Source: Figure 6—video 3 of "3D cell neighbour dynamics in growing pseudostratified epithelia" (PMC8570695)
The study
The authors use light-sheet microscopy of embryonic mouse lung explants, cell segmentation and physical theory to study how epithelial cells are arranged with their neighbours through the tissue thickness and over time.

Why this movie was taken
It shows the surface segmentations used to measure cells in a cultured E12.5 distal lung bud (Shh GFP-Cre/+; ROSA mT/mG). Green is membrane-targeted GFP in epithelial cells. The coloured patches are single cells outlined by watershed on curved surface meshes (MorphoGraphX); colours are probably random labels, as in the paper's other segmentations. Two views of the bud are side by side, unlabelled; from the caption's order and the geometry, left is probably the basal (outer) surface and right the apical (inner) surface. The authors readjusted the segmented region between time points. Eleven time points, 20 min apart, clock 0 to 200 min. Scale bar 20 µm. The caption says "CUBIC-cleared", but the text describes live culture.

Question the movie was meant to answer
How are cells arranged on the apical and basal surfaces of the bud, and does this change over time?

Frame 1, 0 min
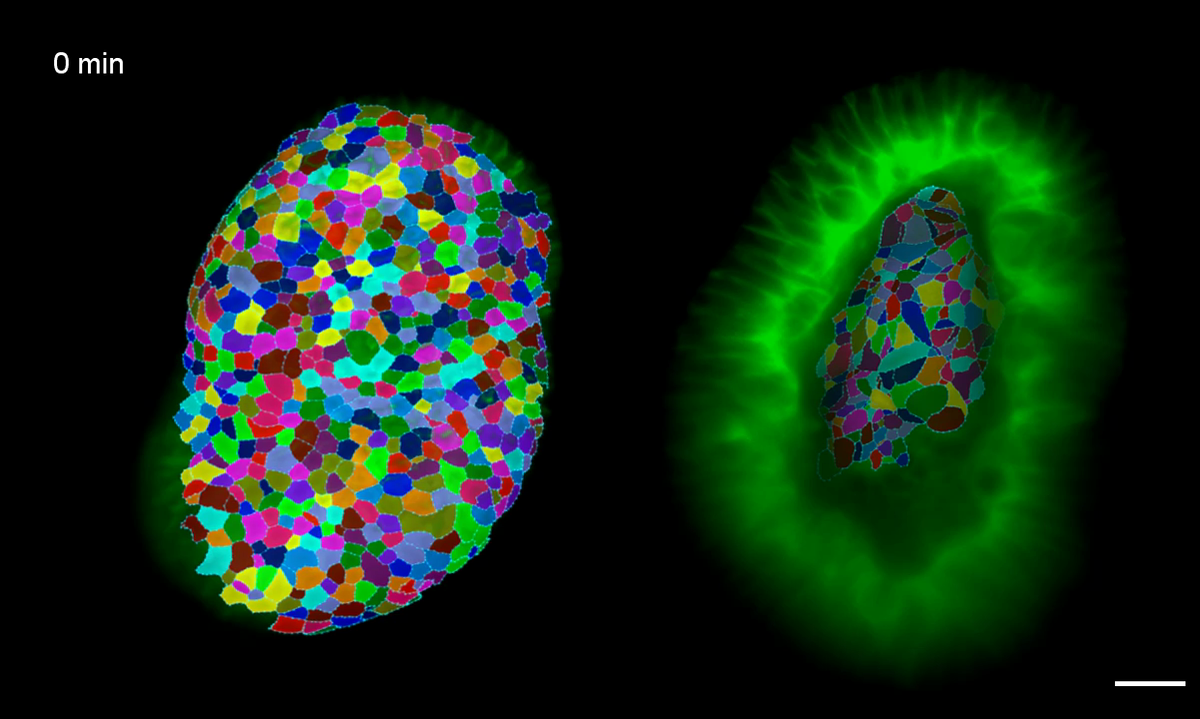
The embryonic lung bud is a closed epithelial tube end, one cell layer thick, wrapped around a fluid-filled lumen. Shh-driven Cre has switched on membrane GFP in the epithelium, so the signal traces cell borders; the surrounding mesenchyme keeps membrane tdTomato instead, which is not shown here. These borders run as thin radial stripes from the outer surface toward the lumen, showing tall, narrow, tightly packed cells. Both ends of the bud are rounded and no stalk is visible, so calling the end with the sharpest stripes the tip is only a convenience. In pseudostratified epithelia generally, each cell spans the layer while nuclei sit at different depths and move to the apical side to divide. A cell is wide where its nucleus lies and thin elsewhere, so its cross-section and neighbours can differ between its two ends.

Both surfaces are fully tiled by polygons without gaps. The outer, probably basal, surface carries hundreds of fairly compact cells, mostly several micrometres across. The smaller patch facing the lumen, probably apical, is more uneven: a few broad cells sit among many small or elongated ones. The broad, rounded ones may be cells rounding for division, as may a few blurred, roundish outlines about 10 µm across within the wall, one of them at the lumen edge, but no chromatin marker confirms this. Only part of the lumen lining is segmented, so patch size is not apical area.

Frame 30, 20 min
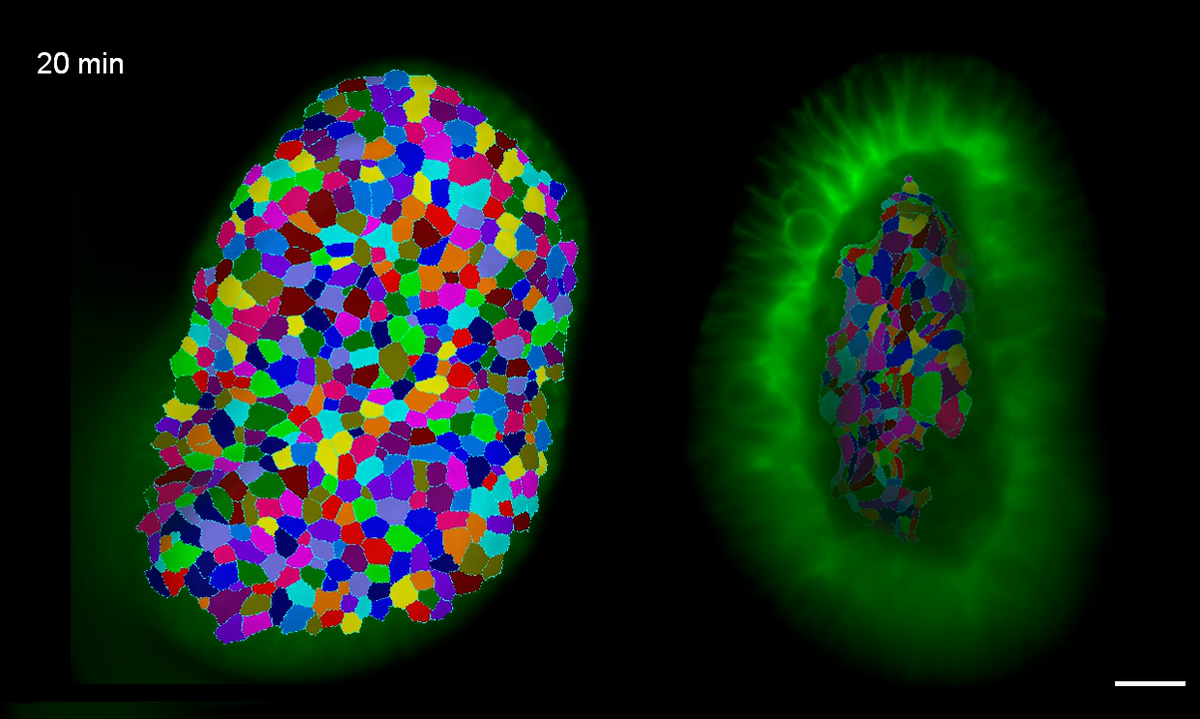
The epithelium keeps both surfaces closed over these 20 min, with no gap or fold, so any growth or division is absorbed without breaking cell contacts. On the probable basal surface, compact polygons of mixed size still predominate, with broad cells beside very small ones. Their typical face looks about a quarter larger than at 0 min (31 versus 25 µm²), but the whole outline in that view is enlarged as well, while the section through the wall is not, so this reflects a changed view rather than cell growth. The lumen-facing patch again mixes a few broad cells with many small or narrow ones, and the narrow ones tend to run along the tube. Labels are reassigned and the segmented region has shifted, so I cannot match cells or claim neighbour exchanges.

Inside the wall, one cell now shows a smooth, round membrane outline about 11 µm across among the thin radial stripes of its neighbours. It is probably rounding for mitosis, when cortical tension and internal pressure rise and push neighbours aside. It appears set back from the lumen edge, though an oblique section could mislead. The lumen looks more evenly oval, but a different optical plane could explain that.

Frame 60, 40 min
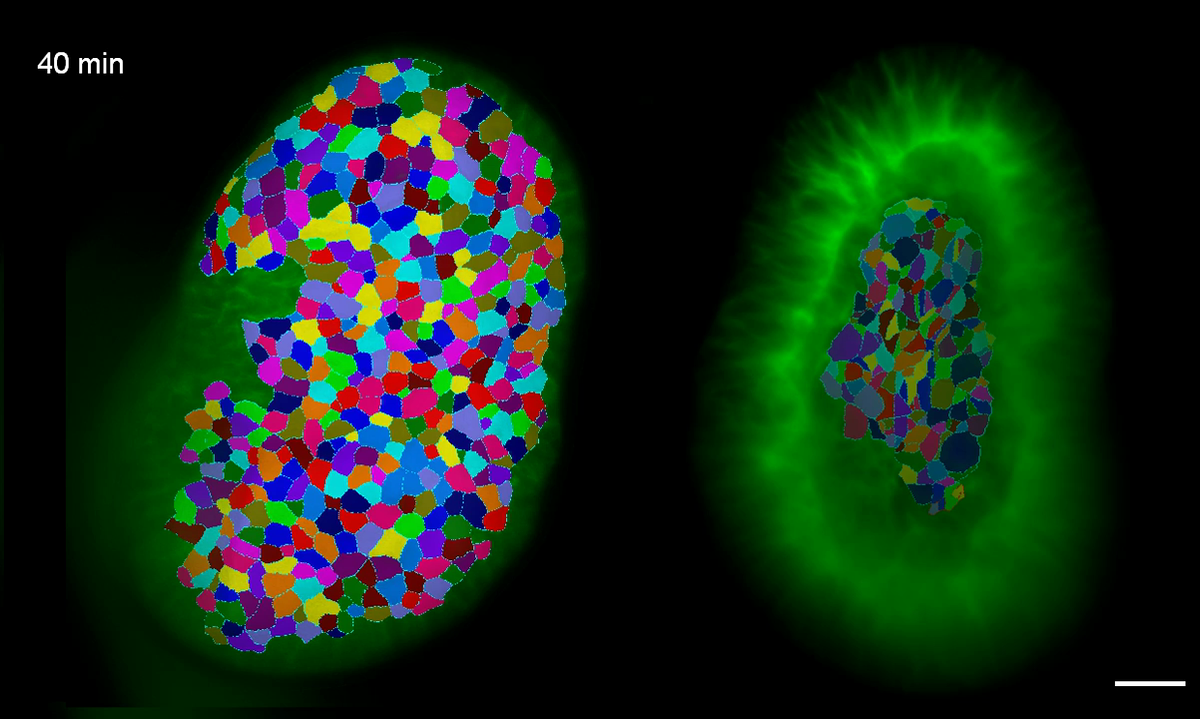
The epithelium keeps its pseudostratified organisation: tall, narrow cells still span the wall as radial membrane stripes, most clearly at the bud tip. On the probable basal surface, compact polygons of mixed size persist. The notch on one flank is an unsegmented region rather than a wound, since membrane GFP continues beneath it.

The round cell seen in the wall at 20 min is no longer visible. Mitotic rounding in epithelia commonly lasts some tens of minutes, so it may have divided and its daughters narrowed back into the layer. No division is visible, though, and a shift in the optical plane would hide it equally well.

Facing the lumen, a few broad, rounded outlines again sit among smaller or narrow cells; the broadest is about 12 µm across, close to the size of that round cell. It may be a cell rounding for division and squeezing its neighbours, but breadth alone is weak evidence: in the mouse and chick neural plate, dividing cells have smaller apical faces than interphase ones (PMC10570144). The size contrast has now appeared at three time points, but without tracking, neighbour exchange remains untested.

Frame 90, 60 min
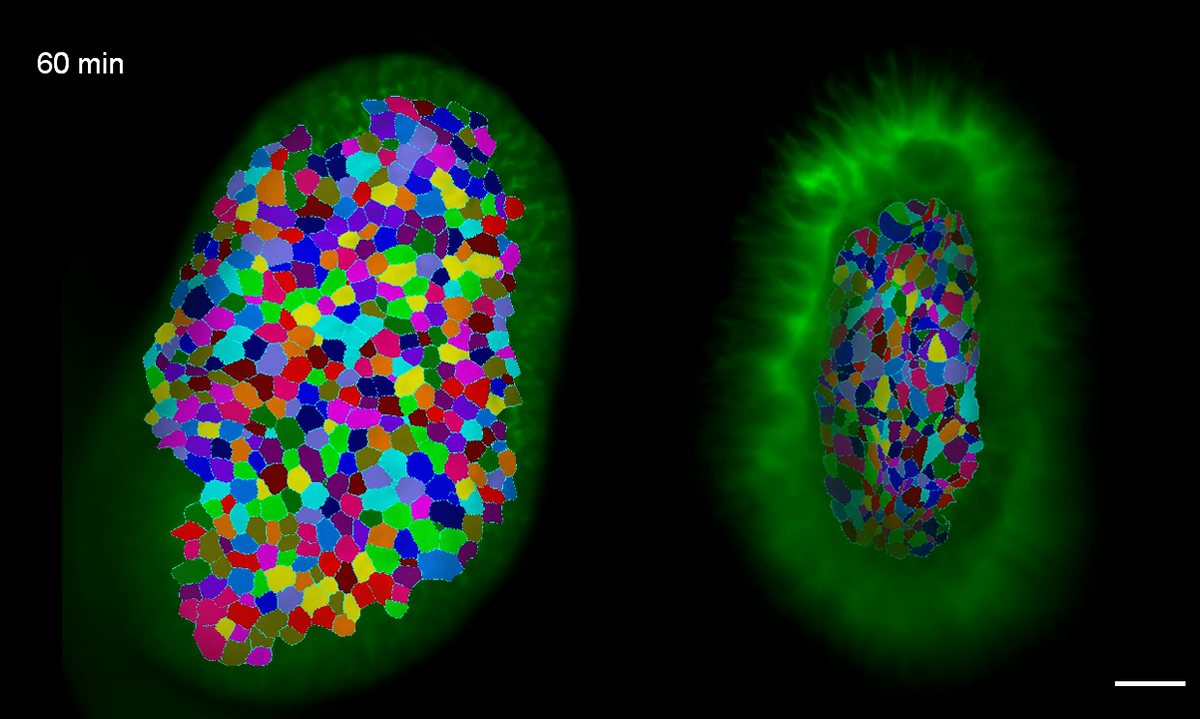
The epithelium keeps the same two packings after an hour, and the larger lumen-facing patch now shows their contrast more clearly. Apical faces are mostly only a few micrometres across, many narrow or wedge-like, with a few broad ones among them, whereas the probable basal faces are generally larger and more compact. Geometry probably explains part of this: if each cell spans the wall, about the same number of cells must share a short inner perimeter and a longer outer one, so apical faces are smaller on average. Nuclear position and mitotic rounding could then add the cell-to-cell spread.

On the basal flank, continuous polygons now fill the former notch, supporting the reading that it was unsegmented rather than wounded. The bare tip likewise still carries membrane GFP. Near the tip, membrane signal has brightened locally within the wall, but no clear round outline identifies a dividing cell. The larger apical patch reflects wider segmentation, not measured growth.

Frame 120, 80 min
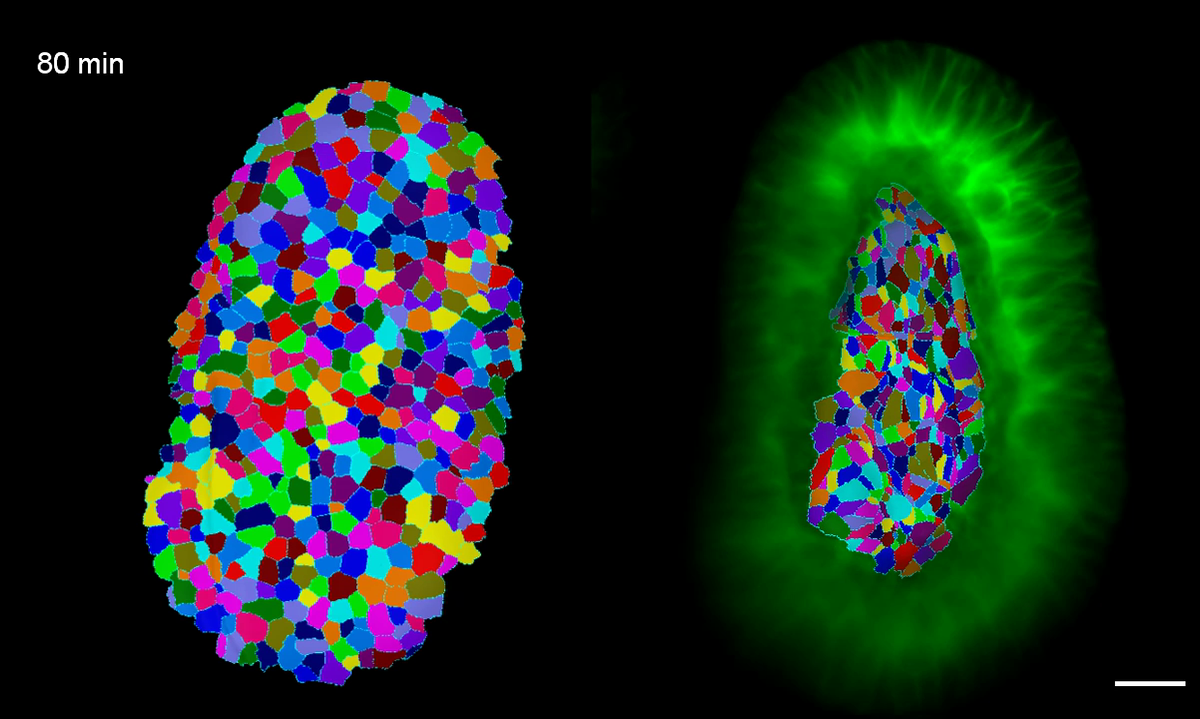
The epithelium still keeps a compact outer packing and a finer, more uneven lumen-facing one. Segmented cells now cover the probable basal surface at the formerly bare tip, supporting the earlier reading that the layer was continuous there. With both ends covered, basal faces prove broader at the two rounded ends than halfway along (typically 38–39 versus 29 µm²), as at 20 and 40 min. A cap that curves in both directions probably spreads the cells' basal ends more than the straighter middle does.

Many apical faces are narrow and drawn out along the lumen's long axis, beside a few broad ones. Mitotic rounding alone would not readily explain that shared direction. Oblique viewing is not enough either, because faces along the middle of the patch align as well as those on its steep sides, and basal faces show no such bias. The lumen is still a wide oval rather than a slit. Uneven tension or shear from moving lumen fluid, which modelling suggests could elongate cells in lung tubes (PMC8126414), are possible causes.

Within the wall beside the tip, a roundish membrane outline about 10 µm across sits among the radial stripes, in the inner half toward the lumen. This is where pseudostratified cells normally round up to divide, so it may be mitotic, but a nucleus-swollen interphase cell cut obliquely could look similar. The lumen now tapers toward the tip, but a shifted optical plane could produce this without lumen remodelling.

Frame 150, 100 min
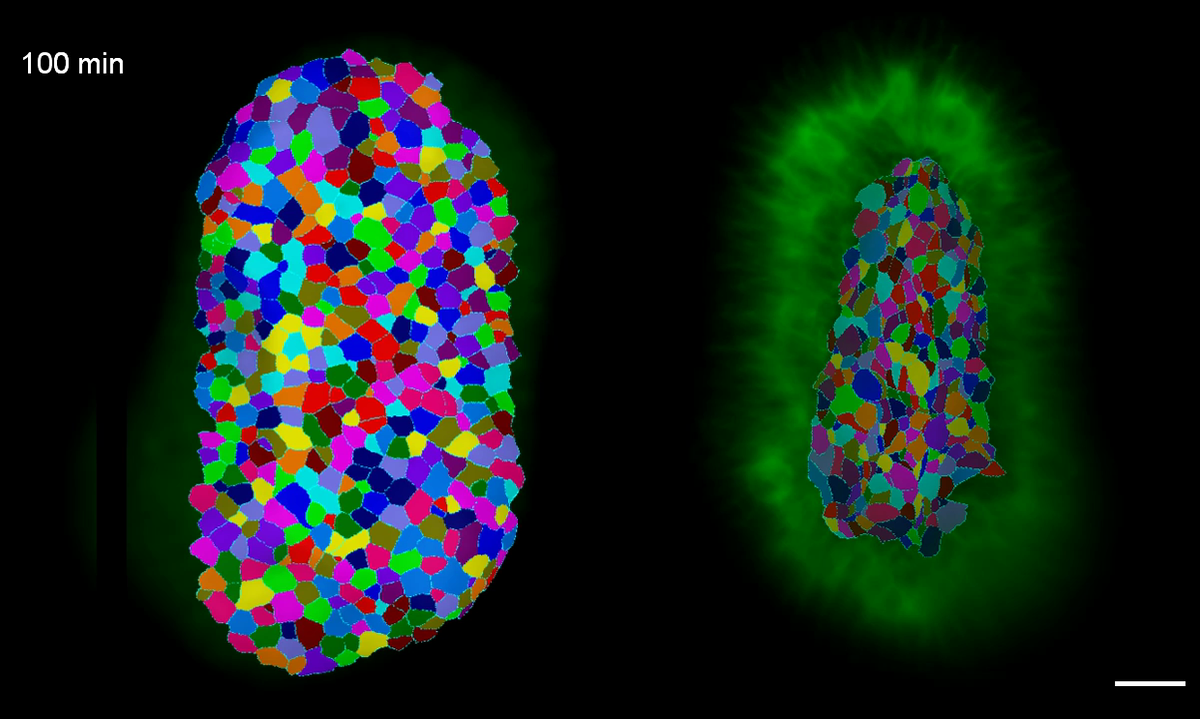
The epithelium holds both packings at 100 min. On the probable basal surface, the smallest faces are often wedged between larger ones and touch only three to five cells, while the broadest touch about seven. The lumen-facing surface follows the same rule. This is the usual link between size and neighbour number in epithelia, expected when cells fill a sheet while keeping their shared borders short and compact. Small basal faces probably belong partly to cells whose nuclei sit nearer the lumen, leaving only a thin basal process. As nuclei move, a cell could gain or lose neighbours, but with labels reassigned I still cannot follow one cell doing so.

Facing the lumen, a few broad faces again lie among narrow ones drawn out along the tube, so that shared orientation has lasted another 20 min. A roundish, thick-walled outline about 10 µm across lies in the inner half of the wall at the tip, on the same flank as the one seen at 80 min but nearer the apex. It may be the same cell, another rounding cell, or an interphase cell cut obliquely; the section is too blurred to tell, and no daughter pair is visible.

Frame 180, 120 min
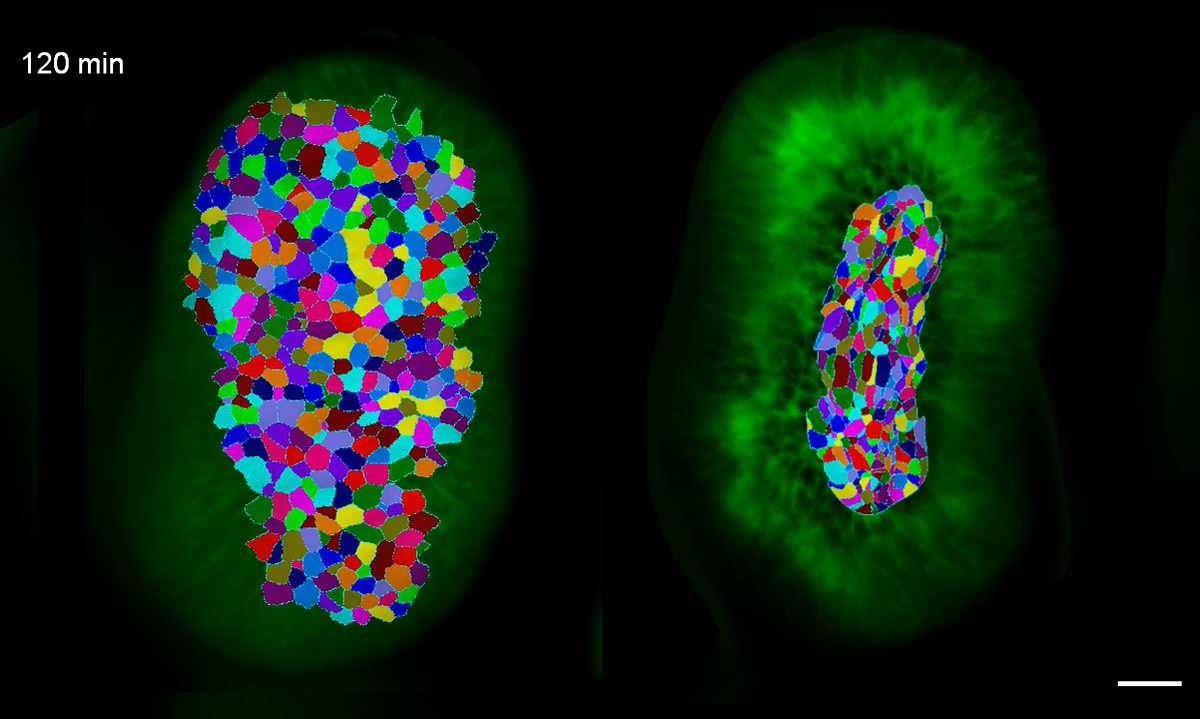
The epithelium keeps its two packings at two hours, with no sign of tissue shrinkage. Both segmented patches are narrower, but membrane GFP continues around the basal patch and the scale bar shows a slightly lower magnification, so the missing cells are unsegmented rather than lost. The basal faces remain compact and mixed in size, small ones still wedged between larger neighbours.

The wall is clearer here: thin radial membrane stripes give way, beside the lumen, to a mesh of small closed outlines a few micrometres across. These are probably the same tall cells cut crosswise where the lumen lining curves away from the section, rather than a second cell layer or a burst of mitotic rounding.

Many apical faces are still narrow along the lumen's length, whereas those toward the end away from the tip look more compact. That regional difference fits an effect of local curvature, though viewing angle could contribute. Neighbour exchange remains unresolved.

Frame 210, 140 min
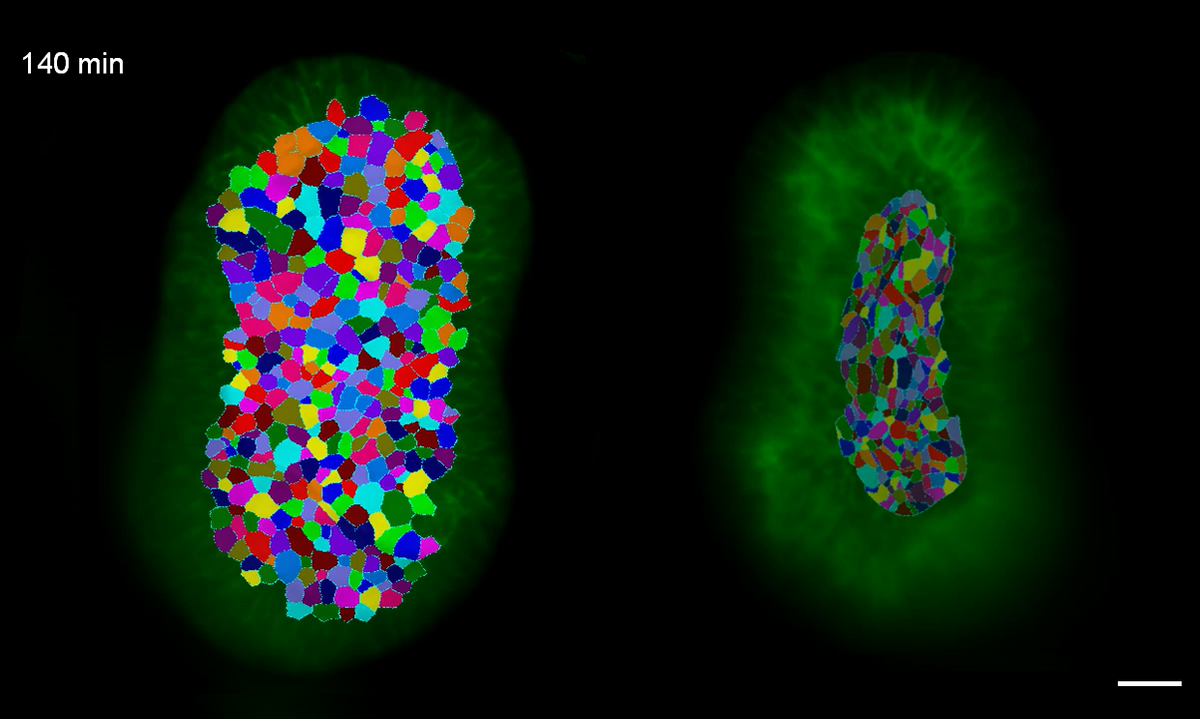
The epithelium remains a closed, pseudostratified wall, with radial membrane stripes still visible around the tip, but only the basal side can be compared over this interval. The lumen-facing outlines match those at 120 min cell for cell, including their labels and patch edge. A living apical surface would be unlikely to stay so exact for 20 min, so the same segmentation was probably shown again, and it says nothing about whether apical neighbours changed.

The probable basal surface has been segmented afresh and still shows compact faces of mixed size. Faces at the tip are broad (typically 42 µm²), while those at the shallow waist and the far end are smaller (30–32 µm²). The inward curve is probably not the main cause, because the middle of the bud already had smaller faces than the tip at 80 and 100 min, before a clear waist. The strong outward curvature of the tip, or regional differences in nuclear position, could explain it better.

Two faint round outlines about 10 µm across lie within the wall, one at the tip and one in the flank beside it. They may be rounding or nucleus-swollen cells, but the blurred section cannot distinguish them.

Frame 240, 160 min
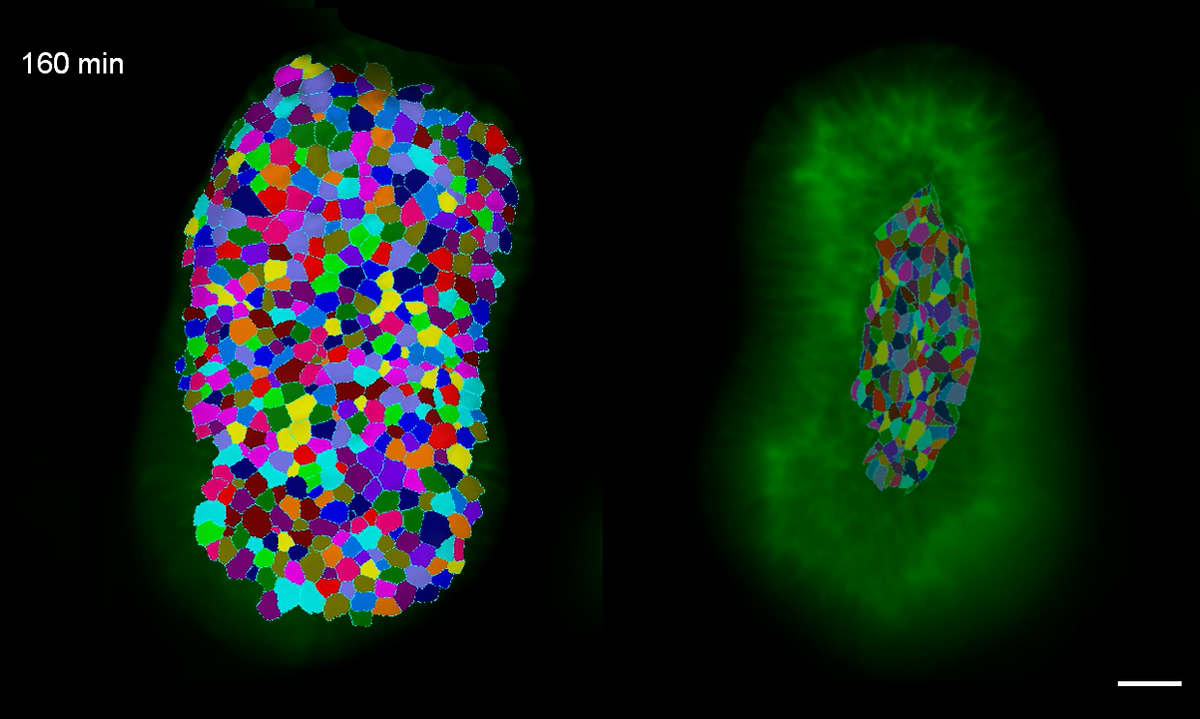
The epithelium keeps its closed, pseudostratified organisation, and fresh outlines on both surfaces make the apical side comparable again. Facing the lumen, many narrow faces are still drawn out along the tube among a few broader ones, and their shared direction is the strongest so far. It is at least as strong along the middle of the patch as on the steep sides, so viewing angle does not create it. This is probably a lasting property of the lining rather than a brief response to dividing cells.

The probable basal faces now tile the tip and both shoulders without gaps. Faces are broader at both rounded ends (34–35 µm²) than through the middle (29 µm²), so the far end again resembles the tip, as at 80 and 100 min. Overall shape therefore seems to set a trend, with nuclear positions probably adding cell-to-cell variation. The wider patch reflects more complete segmentation, not a burst of growth. Its uneven tip edge is not evidence of a new cleft, since radial membrane stripes still follow a smoothly rounded tip.

